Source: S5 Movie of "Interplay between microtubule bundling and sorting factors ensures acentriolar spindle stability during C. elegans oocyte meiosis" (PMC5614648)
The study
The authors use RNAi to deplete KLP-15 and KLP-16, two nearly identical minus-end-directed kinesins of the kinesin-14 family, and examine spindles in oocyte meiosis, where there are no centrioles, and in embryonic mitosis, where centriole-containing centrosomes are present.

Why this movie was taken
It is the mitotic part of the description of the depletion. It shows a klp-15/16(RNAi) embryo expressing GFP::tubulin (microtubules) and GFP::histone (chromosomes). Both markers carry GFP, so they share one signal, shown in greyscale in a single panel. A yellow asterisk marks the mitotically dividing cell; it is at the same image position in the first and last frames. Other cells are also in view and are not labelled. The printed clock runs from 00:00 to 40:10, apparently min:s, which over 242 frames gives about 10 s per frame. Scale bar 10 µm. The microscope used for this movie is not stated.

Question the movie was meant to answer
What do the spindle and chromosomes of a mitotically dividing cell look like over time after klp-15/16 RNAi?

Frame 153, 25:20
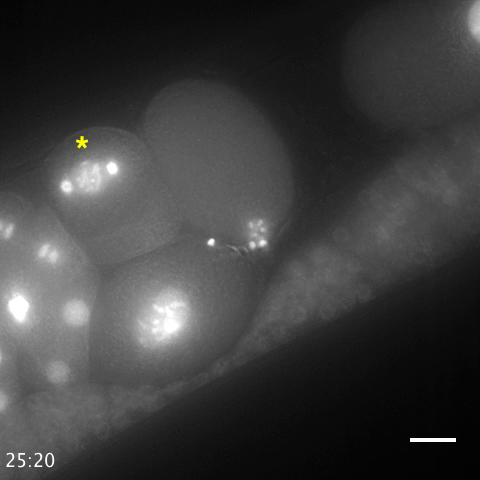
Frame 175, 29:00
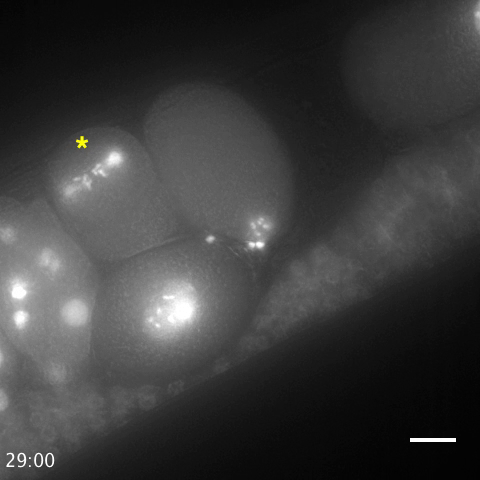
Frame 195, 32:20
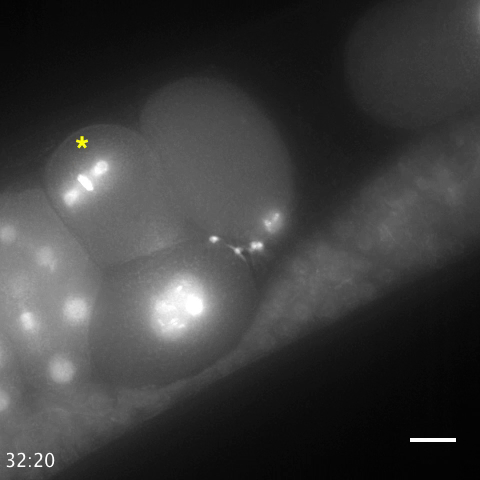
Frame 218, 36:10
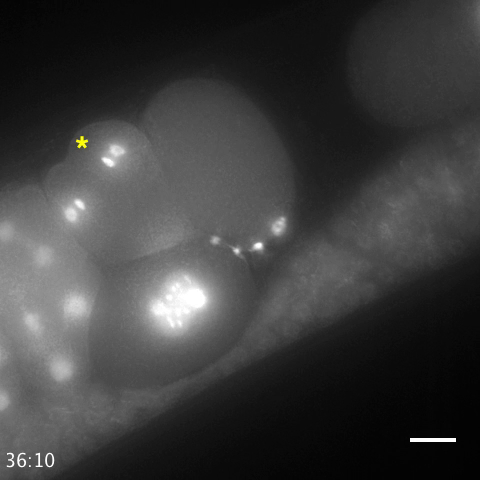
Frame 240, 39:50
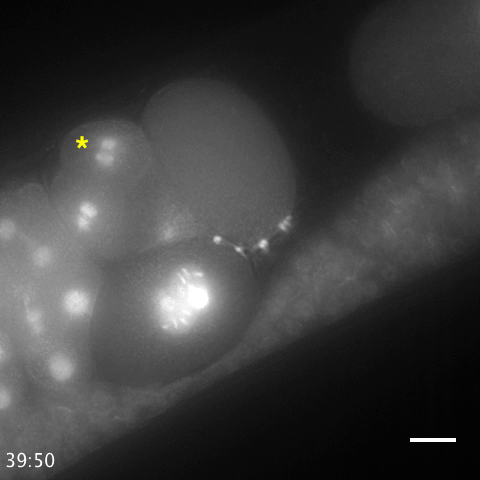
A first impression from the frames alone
Zygote chromosomes stay scattered around two poles for about 15 min while other cells align in about 1 min. Frames: separate chromosome rods are visible in a tubulin-rich halo from about 25:20, and no plate has formed by 40:10. Many rods sit at the periphery of the halo rather than between the poles, which look only about 7 µm apart. In the same field the starred cell goes from strung-out chromosomes to a plate in about a minute. Known: a wild-type zygote normally aligns its chromosomes within a few minutes of envelope breakdown. Inference: the first mitosis may be selectively affected, through extra or abnormal maternal chromosomes after faulty meiosis, a spindle that fails to lengthen, a checkpoint delay, or stress from immobilization and light. Persistent envelope remnants holding the chromosomes in a territory are another option. This qualifies the simple reading that mitosis is unaffected, although the spindle may also be seen nearly end-on.

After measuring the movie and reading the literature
One-cell embryo stalls before its first division
In this movie the single one-cell worm embryo that could be followed keeps its egg and sperm nuclei side by side with condensed chromosomes for about half an hour without dividing; the cause is untested, with heavy anaesthetic the likeliest and an effect of the depleted motors not ruled out.

What would decide the cause is missing: there is no control mitosis movie, no envelope marker and no second zygote. What follows concerns one of one zygote.

The lower one-cell embryo really does fail to make a metaphase plate by the end of the movie. What it is doing is probably different from the first reader's account. Its egg and sperm nuclei meet at about 08:30-09:00 with a centrosome at each end of their junction. Band-passed images show this arrangement still there at 40:10: two lobes with rods inside, and the two centrosomes at the cleft. The rods appear off the pole axis because they are still in two nuclear territories. The poles are 8-10 µm apart in the image plane, so this is not a plate seen end-on.

The starred cell shows what dispersal looks like. The brightness between its poles falls from about 203 to 142, and a plate follows. In the zygote the lower-quartile brightness is flat from frame 132 and the flanks stay sharp. The best reading is a late-prophase stall of about 31 min after pronuclear meeting. Against it, the averaged raw profile shows no dip between the lobes, a focus jump overlaps the starred cell's fall, centrosome glare could mask a loss of signal, and the earlier doubling of brightness could be tubulin entering leaky pronuclei.

The contrast with the starred cell is smaller than stated. That cell takes about 9.5 min from its first in-focus condensed chromatin to a plate, and about 6 min from disc loss to anaphase. Control one-cell embryos take about 3 min from breakdown to anaphase (PMC10488725), a rough comparison across stages. So the neighbour also looks slow.

The Methods offer an ordinary reason. A movie of this strain at this interval was made after about 30 min in 2% tricaine and 0.4% tetramisole. The text calls it S3, but S3 is a fixed spindle, so it probably means this movie. Brief anoxia holds prophase chromosomes near the nuclear membrane (PMC1343549). Against a general arrest, three of three other divisions followed finished, and the centrosomes are large and bright.

An effect of the depletion, direct or through abnormal maternal chromosomes, stays possible. The paper's 12/12 normal spindles were already formed and would not reveal a delay before breakdown. The source cites this movie for normal one-cell mitotic spindles and does not discuss the zygote in the passages read. Control and depleted zygotes in weak or no anaesthetic, with an envelope marker, would settle it.

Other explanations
1. Depletion-linked delay of mitotic entry in the zygote (about 25%): direct, or through abnormal maternal chromosomes after faulty meiosis. For: neighbours divide while the zygote does not; the paper scores aneuploid MII embryos and extra polar bodies and pronuclei (Fig 6). Against: this zygote shows one ordinary-looking maternal pronucleus, and 12/12 fixed mitotic spindles are normal (Fig 1E), though formed spindles cannot exclude an earlier delay. No control.
2. Permeabilised pronuclei with a persistent envelope or lamina, as after PLK-1 loss (about 10%; PMC7544505). For: lobes stay separate while halo brightness doubles. Against: the published embryos go on through anaphase to paired nuclei. One colour cannot tell nuclear tubulin from free histone.
3. Prometaphase with failed alignment and checkpoint delay, the first reader's main picture (about 5%). Against: no dispersal of the territory, lobes beside rather than between the poles. The missing dip in the raw profile keeps it open.
4. A normal plate seen end-on (about 1%). Against: two poles 8-10 µm apart in the plane, and rods in two lobes.
5. Focus or saturation artefact (about 1%). Against: the arrangement survives many focus changes.
The remainder is unassigned.

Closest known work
NEAREST, PMC1343549 (opened): anoxia for 30 min leaves prophase blastomeres with condensed, separate chromosomes near the nuclear membrane. Same: stage and appearance. Different: wild type, defined anoxia, fixed nuclei, reduced microtubules; neighbours here still divide. Left as new: only that one klp-15/16(RNAi) zygote looks like this live, with cause unknown.
PMC10488725 (opened): spd-3 mutants; gives control timing (plate about 120 s, anaphase 180 s after breakdown). Different: meeting-to-breakdown is unchanged and the delay comes after breakdown, the reverse of this zygote.
PMC7544505 (opened): PLK-1 and lamina; parental chromosomes stay in separate envelopes. Same: two separate sets. Different: mitosis proceeds.
PMC10355831 (not opened; abstract): PLK-1-driven pore disassembly is needed for permeabilisation.
PMC11022077 (not opened; abstract): checkpoint-prolonged first mitosis in pam-1 mutants.
PMC5614648 (source, opened): no delay reported in the passages read. The one klp-15/16 mitosis search returned no paper whose title or opening reports a zygotic prophase delay.

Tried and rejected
The thresholded halo area and brightness in the starred cell depend on the pole peak after territory loss, and its lower quartile fell only slightly, so I replaced them with a profile perpendicular to the pole axis. Automatic pole finding was unreliable before about frame 175 because chromosomes compete with the dim pole; the pole distances use hand-placed positions. Chromosome counting was not attempted: blur gives no reliable number. The averaged raw profile did not show a dip between lobes; the two lobes rest on band-passed images and the log-scaled outline.

